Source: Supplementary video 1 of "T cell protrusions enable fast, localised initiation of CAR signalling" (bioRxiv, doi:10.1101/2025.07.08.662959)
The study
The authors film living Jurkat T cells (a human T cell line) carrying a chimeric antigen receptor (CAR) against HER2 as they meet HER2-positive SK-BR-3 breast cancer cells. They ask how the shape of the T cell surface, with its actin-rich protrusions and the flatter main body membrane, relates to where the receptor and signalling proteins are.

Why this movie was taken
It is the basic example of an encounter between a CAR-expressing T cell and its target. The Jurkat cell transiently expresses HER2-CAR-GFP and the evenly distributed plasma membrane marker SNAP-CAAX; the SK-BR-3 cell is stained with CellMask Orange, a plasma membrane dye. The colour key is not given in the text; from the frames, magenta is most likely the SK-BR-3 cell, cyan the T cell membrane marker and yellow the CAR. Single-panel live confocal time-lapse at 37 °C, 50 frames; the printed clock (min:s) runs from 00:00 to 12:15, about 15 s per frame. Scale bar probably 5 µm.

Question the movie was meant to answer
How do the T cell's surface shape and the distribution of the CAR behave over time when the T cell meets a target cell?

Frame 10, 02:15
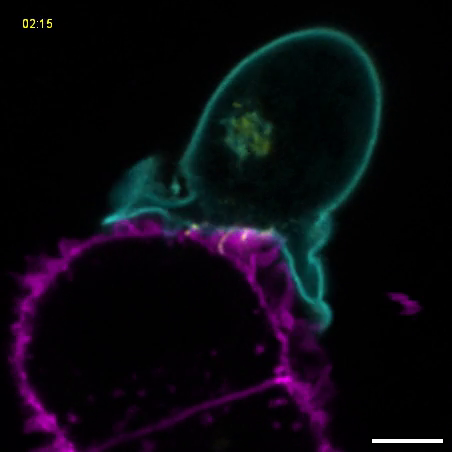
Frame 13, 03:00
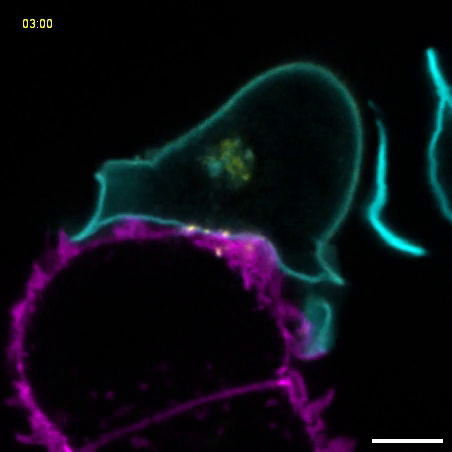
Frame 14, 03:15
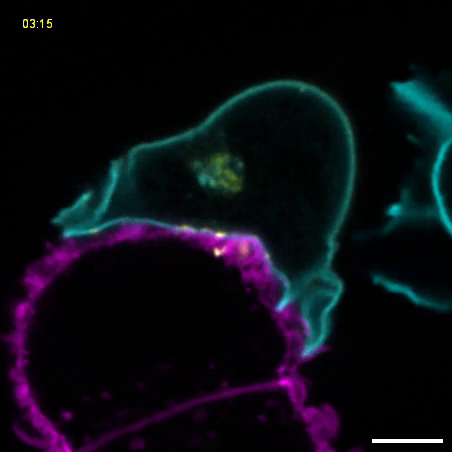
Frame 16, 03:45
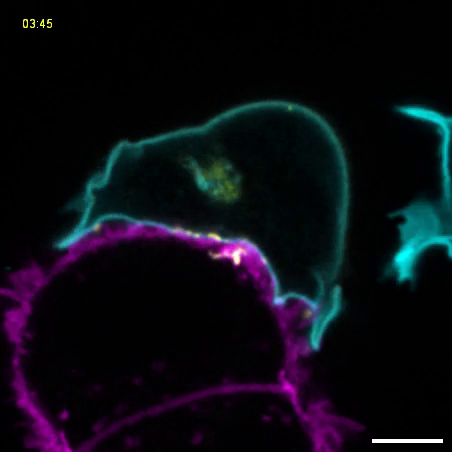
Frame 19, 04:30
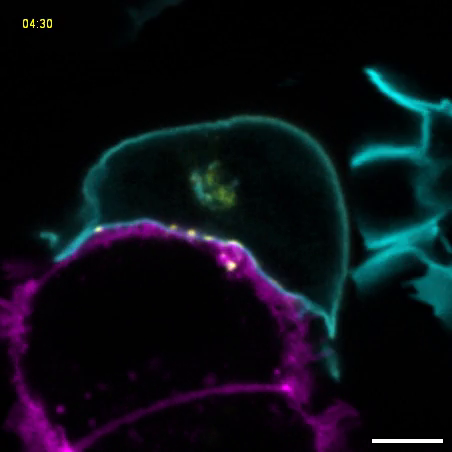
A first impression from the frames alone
CAR spots end up inside the SK-BR-3 outline with CellMask and little SNAP-CAAX, then lose CAR. Frames: CAR streaks curve among target folds from 02:15 and condense into spots. By 09:15-11:15 several spots with both CAR and CellMask lie beneath the T cell membrane line, some about 1-1.5 µm inside the target. At 12:15 the CellMask-bright spots there mostly lack CAR. Known: trogocytosis and shedding of receptor-rich microvilli occur at T cell contacts, and GFP dims in acid compartments. Inference: the target may pull in HER2-bound CAR within minutes. Low SNAP-CAAX would then mean the transfer selects receptor over bulk T cell membrane. T cell protrusions embedded in the target and cut in cross-section remain the main alternative.

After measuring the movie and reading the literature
CAR spots buried in the cancer cell edge
In one filmed encounter, engineered receptor from a T cell ends up 1-2 µm inside the cancer cell's outline; it arrives on T cell protrusions buried in surface folds, and two of three followed spots later show no visible link to the T cell, but uptake into the cancer cell is not proven and fading of the receptor there is not supported.

No test here shows uptake: the movie is a single plane, without endosome marker or cell separation. What follows is one cell pair.

When the Jurkat cell meets the SK-BR-3 cell, CAR does not stay only on the contact line. From about 02:00 CAR streaks run down among the target's ruffles, and the paper marks them as T cell protrusions. As the contact flattens they shorten into spots 1-2 µm beneath the T cell membrane. Deep CAR spots average 2.5-3.9 per frame from f9, with none in f1-4 and almost none along the free edge. The position claim stands.

Are the spots still attached? I measured the brightest path from each spot to the T cell line. Early streaks were linked in 6 of 6 measurements, and the shaft in the LAT movie in 7 of 7, so the test can see a neck. The early body was linked in 0 of 11 frames from f19 to f29, and the flank body in 0 of 8 from f39 to f46. The central cluster stayed linked in 4 of 4. Thus two of three followed spots lose a visible link. Against this, the early body also showed a gap at f12-14 and was linked again at f15-18, so a gap in one plane can mislead. Of five movies opened, one repeats an unlinked CAR-bearing CellMask body (video 3, 5 of 5 measured frames), one shows linked protrusions only, and three show nothing clear by eye. I put detached CAR material held by the target at 0.6, and closed endosomes at 0.4.

Low SNAP-CAAX is real within the limits of display video, but the ratio is already 0.48 in f9-14, when streaks are linked. CAR clustering before any transfer explains it; the later fall to about 0.3 leaves a little room for selectivity.

The claim that spots then lose CAR is not supported. None of three followed objects shows lasting CAR loss with CellMask and SNAP kept; the central site is a partial fit, but SNAP falls too and CAR partly returns. The plainest CAR-free CellMask body had no CAR in 21 frames. Leaving the plane is simpler.

The preprint shows target-side spots in Fig 2A vi without comment and reports interdigitations only; other figures show embedded protrusions. CAR transfer to tumour cells, HER2 CAR included, is published (PMC10749292), as is target uptake of TCR ectosomes (PMC7614748). What is left as new is the timing and the protrusion-to-spot sequence in one cell. Volume imaging with a pH-resistant CAR tag would decide it.

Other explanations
1. Protrusions still joined out of plane: for, central cluster 4 of 4 linked, LAT movie 7 of 7 linked, relinking at f15-18; against, 11 of 11 and 8 of 8 consecutive unlinked frames. About 0.4 for all spots. 
2. Receptor-selective transfer over bulk membrane: low SNAP/CAR (0.48) is already there in linked streaks, so clustering before transfer is enough; the later fall to 0.26-0.34 is in its favour but comes from clipped, compressed video. About 0.15. 
3. CAR-GFP quenching in acid compartments: 0 of 3 objects clearly fit; the central site is the only partial fit. About 0.1. 
4. CellMask bleed-through: a CellMask-bright body without CAR over 21 frames and no deep CAR in f1-4 argue against it. About 0.03.

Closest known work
Nearest: PMC10749292 (opened): CAR molecules, including HER2 CAR, pass from CAR-T to solid tumour cells through the synapse; live imaging every 3-5 min, immunogold EM, CAR acquired and not CD3. Same: CAR transfer to the target. Differs: mostly overnight co-culture; in the passages I read, no protrusion-to-spot sequence. PMC7614748 (opened): TCR ectosomes bud at the CTL synapse and are taken into targets in clathrin-decorated structures; notes that EGFP probe signal diminishes in acid compartments. Differs: TCR, CTLs, mainly fixed EM at 20-60 min. PMC6128830 and PMC10205730 (abstracts only): TCR-rich microvilli particles left on antigen-presenting cells. PMC9963302 (abstract only): clathrin/ESCRT release of TCR vesicles. Left as new: the 15 s protrusion-to-unlinked-spot sequence within minutes, in one cell.

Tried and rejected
Bleaching as the cause of CAR disappearance (contact-line CAR 85 at f50). CellMask bleed-through. CAR-specific fading. The yellow-only object deep in the target in video 3, f40-44, was not used: it lacks CellMask and a similar object crosses the T cell side. One faint deep CAR spot at f26 (66,290) was seen once. Tracker jumps were dropped: early body after f30, flank at f49, video 3 at f74-75. The f38 (216,251) neck value landed on a weak peak (signal 34) and was not used; smaller spots at f39 and f44 were at or just under band level (36 against 38; 37 against 42). A first neck run stopped with an error and was rerun with a slightly lower SNAP threshold and any large SNAP object as goal.

